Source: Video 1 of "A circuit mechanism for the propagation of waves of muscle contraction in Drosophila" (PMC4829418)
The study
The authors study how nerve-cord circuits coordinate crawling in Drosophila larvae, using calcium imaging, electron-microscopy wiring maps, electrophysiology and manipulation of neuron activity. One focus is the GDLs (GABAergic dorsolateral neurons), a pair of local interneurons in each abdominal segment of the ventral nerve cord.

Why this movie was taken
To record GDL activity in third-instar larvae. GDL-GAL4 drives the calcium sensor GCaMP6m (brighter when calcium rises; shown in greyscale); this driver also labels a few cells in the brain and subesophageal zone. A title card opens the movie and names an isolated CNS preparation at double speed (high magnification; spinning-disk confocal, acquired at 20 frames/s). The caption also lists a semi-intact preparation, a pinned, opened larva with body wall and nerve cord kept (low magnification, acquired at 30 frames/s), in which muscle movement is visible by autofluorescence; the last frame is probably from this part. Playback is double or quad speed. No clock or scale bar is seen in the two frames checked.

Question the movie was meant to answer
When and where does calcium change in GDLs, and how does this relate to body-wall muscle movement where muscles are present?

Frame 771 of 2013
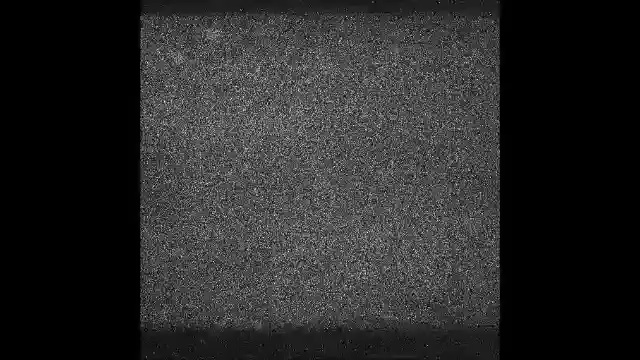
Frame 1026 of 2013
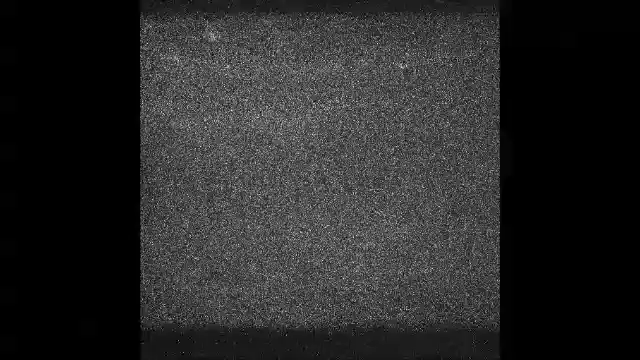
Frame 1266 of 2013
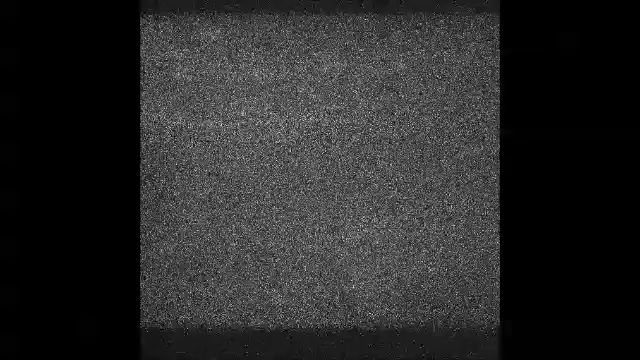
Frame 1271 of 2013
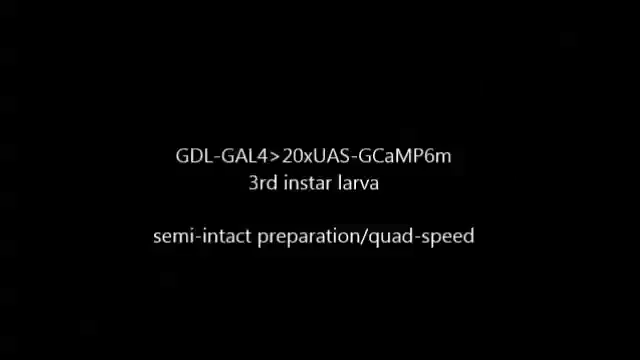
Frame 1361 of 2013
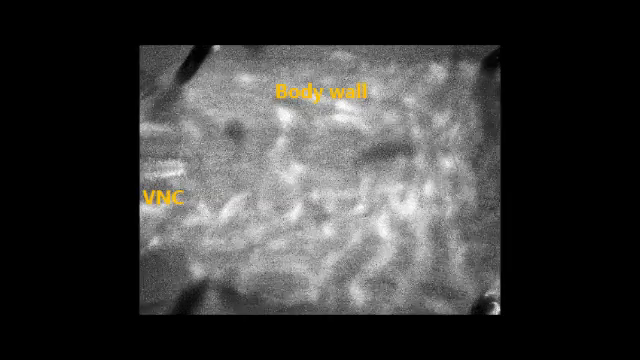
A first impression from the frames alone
A midline process is active between GDL waves, before one wave as well as after bursts. Seen: the same thin streak is clear at frame 1034, when the GDL clusters are dark and about 40 frames before the second backward wave (from about 1073). It is not evident at frame 1092, when four clusters are bright, and is clear again at frame 1149 after the wave. Earlier notes saw it after the rear burst (about frame 895) and called it a post-burst signal. The 1034 event is some 145 frames after that burst, so 'active between waves' fits better than 'follows a burst'. Inference: it may be a neurite of another driver-labelled neuron, perhaps descending from the brain or subesophageal zone, whose activity alternates with GDL waves or gates the next one. It may instead be a GDL branch whose calcium is separate from the soma region. A similar faint longitudinal line near this level is visible in the forward recording, but its timing was not resolved.

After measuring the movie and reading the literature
A non-GDL-like nerve process fires between crawling waves
In an isolated fly-larva nerve cord, a thin lengthwise nerve process lit up four times, each time while the imaged inhibitory GDL neurons were quiet, and in the forward recording a spot on a similar line lit up in all six gaps between waves, shortly before activity restarted at the rear; it may belong to a descending neuron labelled by the same driver, but that is untested.

Identity and function are untested: nothing here traces the process to a cell body or manipulates it.

GDL neurons pass waves of activity along the larval nerve cord. The first reader saw a thin streak medial to the GDL row, bright when the GDLs were dark, before and after a backward wave, and suggested a non-GDL neuron active between waves.

The streak is real. Four strong events peak at about 737, 901, 1033 and 1137. With the template built without the tested event, z is 7.3 to 14.1; for three events 110 null positions reach only 2.3, but for 737 one null position is higher (13.1). A plain line measurement shows the same humps less strongly, and a control line stays flat. It was at baseline during both backward waves.

The timing claim is narrower than first written. All four backward events fall outside GDL activity, but chance would give that 15% of the time. Three of four follow a GDL burst by about 25 frames; only 1033 does not. One of two waves has no event before or after it nearby. 'Between waves' describes the events; 'gates the next wave' is not supported.

Two measurements extend it. A patch about 150 pixels further forward on the same line brightens with the streak (r 0.72 at zero lag), although points between them are weakly related. That suggests one long process, unlike GDLs, which stay within a segment. In the forward clip, a spot on a similar line peaks in each of six gaps between waves; six of its eight peaks are followed within 12 frames by the rear cluster's rise (shift p 0.019). Two of eight peaks coincide with waves. I chose this analysis after seeing the traces, and cannot show that both clips contain the same process.

The paper offers a likely identity. In Fig 1E, medial synaptic puncta in this driver are attributed to descending neurons, at about the streak's lateral level; it is not at the midline. Longitudinal expression remains when nerve-cord expression is blocked, and chordotonal axons are removed. Fig 2, its supplement and Fig 6 do not plot this signal.

The closest known result is that A31c and A26f neurons fire before forward waves, A31c with SEZ input. Between-wave activity is a known kind; what is left as new is its appearance in an unidentified longitudinal process of GDL-GAL4, in one video. The authors controlled for non-GDL cells with tsh-GAL80. The test is GCaMP imaging of GDL-GAL4 with tsh-GAL80 beside a wave marker.

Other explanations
1) Independent calcium in a GDL dendrite or branch (about 18%). For: GDL dendrites reach medially, and the middle of the forward line follows GDL waves (may include scattered light). Against: GDL arbours shown are segmental, and the streak is at baseline while its neighbouring GDL cluster is brightest.
2) Residual chordotonal sensory axons (about 10%). For: they form a longitudinal tract in the parent driver. Against: no expression with iav-GAL80 in panels D,E; nerves are cut; tract appears nearer the midline.
3) An unrecognised VNC neuron, for example an interwave A31c/A26f-type cell (about 10%). For: those fire before forward waves. Against: the paper says GDLs are the only VNC neurons in the driver.
4) Noise, compression or focus (about 2%; higher for the 737 event alone). Against: held-out nulls for three events, fixed position, small drift, flat control.
Timing rivals: random with respect to backward waves is not excluded (p 0.15); post-burst fits 3 of 4 backward events; pre-rear-onset fits 6 of 8 forward peaks. The forward spot could also be a late response to the wave just ended, though its lag from that wave is more variable.

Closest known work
Nearest: PMC10409504 (opened, passages): GABAergic A31c and A26f fire synchronously across segments before fictive forward waves and A31c gets SEZ descending input S10. Same: between-wave, pre-forward timing. Different: other neurons and driver; descending cells not imaged in the passages read. PMC4829418 (source, opened): same driver and medial terminals attributed to descending neurons; no activity of them found. PMC4637366 (opened, passages): fictive patterns and effect of removing brain/SOG, motor neurons only. PMC6097840 (opened, passages): MDN descending neurons active in backward crawling, Pair1 onto A27h; not this driver. PMC4559423, PMC7605633, PMC11357356, PMC9807459: seen only as search results. Left as new: activity of this unidentified longitudinal process in GDL-GAL4, in one video.

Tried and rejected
Noise or display artefact: rejected for 901, 1033 and 1137; the 737 event did not beat every own-template null (13.1 versus 7.3). Glare hiding a wave-locked streak: rejected, baseline in waves. Lagged coupling to GDLs in the backward clip: not significant. Backward alternation: p 0.15. Contralateral mirror: none (r -0.05 to -0.14). Same preparation in both clips: registration correlation 0.56, inconclusive. Video 2: not testable. Searches found no report of this process.

